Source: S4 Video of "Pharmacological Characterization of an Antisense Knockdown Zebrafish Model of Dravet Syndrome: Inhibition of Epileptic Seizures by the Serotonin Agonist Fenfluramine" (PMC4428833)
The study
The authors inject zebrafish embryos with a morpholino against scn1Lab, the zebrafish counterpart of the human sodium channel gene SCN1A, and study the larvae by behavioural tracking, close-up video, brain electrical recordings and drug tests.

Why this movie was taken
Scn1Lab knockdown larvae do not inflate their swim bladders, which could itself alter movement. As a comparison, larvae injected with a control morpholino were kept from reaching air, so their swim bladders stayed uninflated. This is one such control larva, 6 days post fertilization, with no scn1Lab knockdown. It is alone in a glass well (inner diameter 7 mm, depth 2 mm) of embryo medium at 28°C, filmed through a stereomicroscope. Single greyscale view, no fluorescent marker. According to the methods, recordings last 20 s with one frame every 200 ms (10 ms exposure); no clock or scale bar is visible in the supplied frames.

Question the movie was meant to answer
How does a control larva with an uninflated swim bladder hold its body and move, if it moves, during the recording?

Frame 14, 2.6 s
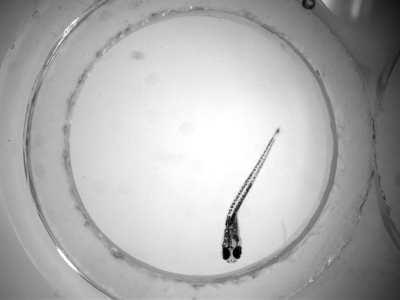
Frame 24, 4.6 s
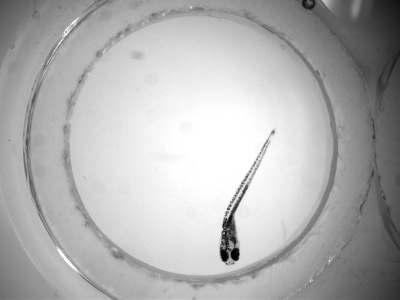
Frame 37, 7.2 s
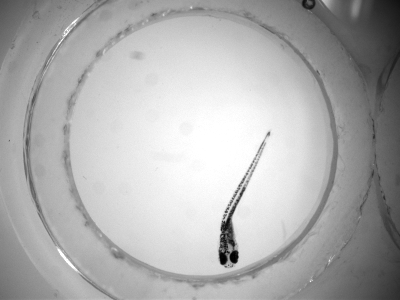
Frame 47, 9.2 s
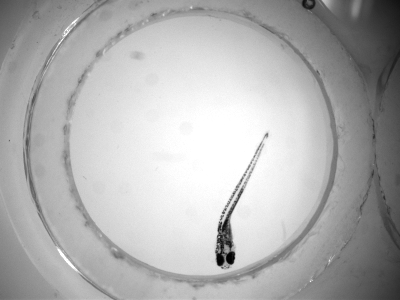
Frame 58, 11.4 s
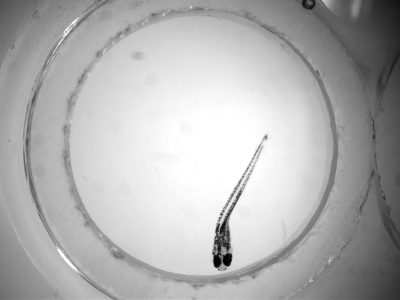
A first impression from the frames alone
Partial righting recurs with near clock-like regularity. Quick partial rightings, each followed by slow tipping, were noted at 0.6, 1.4, 2.4, 3.2, 4.2, 5.2, 6.2, 7.0, 7.8, 8.8, 9.6, 10.4 and 11.0 s. The 12 intervals are six of 0.8 s, five of 1.0 s and one of 0.6 s: mean about 0.87 s, coefficient of variation about 0.14. Part of that scatter is the 200 ms sampling. Spontaneous bout intervals in larvae are usually more irregular. Two mechanisms fit (inference): a relaxation oscillator, in which the gas-free body tips until a vestibular tilt or tilt-rate threshold triggers a push, or a steady bout pacemaker whose strokes happen to right the body. The background mentions no such rhythm, and a low-resolution tracker would probably score this larva as motionless.

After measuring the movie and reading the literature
Gas-free fish larva rights itself about every second
A zebrafish larva without gas in its swim bladder slowly tips sideways and is brought partly upright by a small swim stroke every 0.6-1.0 s, which is close to the normal pace of swim strokes in a gas-filled sibling, so the beat is probably ordinary stroke timing made visible by an unstable body.

What cannot be decided comes first. Whether each righting is set off by tilt or by elapsed time is open. In S4 the two rise together (r=0.90). In S3 time predicted better with all 15 events (AUC 0.93 against 0.86), but dropping one weak event removes that advantage and raises the interval CV from 0.165 to 0.33-0.37. Imposed tilts, otolith-deficient larvae or faster filming would be needed.

What is seen is firm. The S4 larva has no gas in its swim bladder and leans near the well wall. For 11 s it tips slowly, then within a frame or two swings partly upright. Tail stripe separation and eye separation draw the same sawtooth (Spearman -0.97). A blind detector found 12 of the reader's 13 events and no extras; the first is weak. Intervals average 0.87 s with CV 0.15, more even than chance timing with a dead time (p=0.007). The wall is still and no frames are repeated.

At 13 of 13 events the head steps forward, and at some a pectoral fin is extended or the tail is blurred, so these look like small swim strokes. The other gas-free control, S3, also tips onto one flank and is restored, 15 times at a mean of 1.39 s. Between movements the two gas-filled controls show no such narrowing of the eyes (0 of 2), while S4 does (84% of quiet frame pairs).

The pace is ordinary. Gas-filled S6, the same age, swims every 0.82 s, and its interval spread does not differ detectably from S4 (p=0.56), although S5 is more irregular (CV 0.49-0.51). Published intervals in light are 0.63-0.69 s. My reading (inference, about 70%) is that strokes at a normal pace act on a body that tips between them, because without gas it cannot right itself by bending. After the large turn at 11.6 s the larva rests at a steady roll and the cycle stops, which fits a tilt trigger as well as a change of state.

The source paper already reports transient loss of posture and subtle movements in gas-free controls, citing S3 and S4; no timing was found, and Fig 2 shows a still and total movement. Of the papers I opened, PMC10006170 is nearest: deflated larvae mostly fail to right without swimming. What remains new is the spontaneous tip-and-stroke cycle and its spacing, in two larvae: a new case of a known kind.

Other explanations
(1) Relaxation oscillator with a fixed tilt threshold, about 10%. For: S4 pre-event lean is fairly constant (CV 0.17); pushes stop when tipping stops; with weak events removed lean predicts S3 as well as or better than time. Against: S3 lean before the 14 later events spans 20-100% of range (CV 0.41); in S3 the body stays near full lean for several frames before 4.8 and 18.8 s; in S4 bigger righting does not give a longer interval (Spearman -0.42, p=0.17).
(2) Ordinary bouts with some tilt or tilt-rate influence, about 15%. For: published link between posture and bout frequency. Against: frame-to-frame lean rate predicted poorly (AUC 0.48 in S4, 0.72 in S3), though 200 ms frames blur rate.
(3) Respiratory pectoral-fin beating alone, about 4%. For: PMC4097112 says larval fins serve respiration and can, uncommonly, beat without the body axis. Against: 13 of 13 forward head steps, tail blur at frame 22; the same review reports fins do not stabilise roll in slow swimming, so fins alone are unlikely to right the body.
(4) Vibration, water motion or camera artefact, under 1%: wall shift 0.00 px, no duplicate frames.

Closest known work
Nearest, PMC10006170 (opened in passages): larvae recover from roll by swimming or, without swimming, by a vestibular body bend that needs gas; deflated larvae keep bending but mostly fail to right. Same: gas-free larvae cannot hold roll without swimming. Differs: imposed tilt, non-swimming trials. Left as new: a repeated spontaneous tip-and-stroke cycle with measured spacing.
PMC10849565 (opened in passages): inter-bout interval in light 0.63 s (smaller swim bladder) and 0.69 s (untreated), SD about 0.5 s; passive between bouts; more frequent swimming in the dark, not in light. Same: similar bout spacing, instability between bouts. Differs: pitch axis, partial gas loss, more scatter.
PMC4097112 (opened in passages): slow swim bouts of about 147 ms occur regularly; finless larvae stay stable in roll; fins respiratory. Differs: no roll cycle in gas-free larvae in the passages read.
PMC5466685 (opened in passages): bout sequences at 10 days; no roll rhythm found.
PMC13678715 (abstract only): fish are unstable and must swim to stabilise posture; bouts in light short, frequent, variable.
PMC6783269 (abstract only): fin-body synergy in upward swims.
Ehrlich and Schoppik on movement initiation and balance could not be found or opened: an untested lead.

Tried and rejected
First eye segmentation merged eye and trunk pigment; corrected. Tail width was not monotonic in S4 and was dropped. A fixed movement threshold gave spurious or merged events in S4 (CV 0.61) and S3 (CV 0.30-0.44), so roll traces were used. Camera shake, duplicate frames and memoryless timing tested and rejected. Timer-over-threshold claim from S3 withdrawn after the leave-out test. A check stopped on an error after S4; rerun as a check. In a check the S4 mean change per frame was spoiled by misread eyes (SD 1.27 px), so only the narrowing fraction and rank test are used; eyes could not be found in S3. Gas-filled larvae showed slight widening, not narrowing (p=0.04 each, under 0.3% per frame), not interpreted.

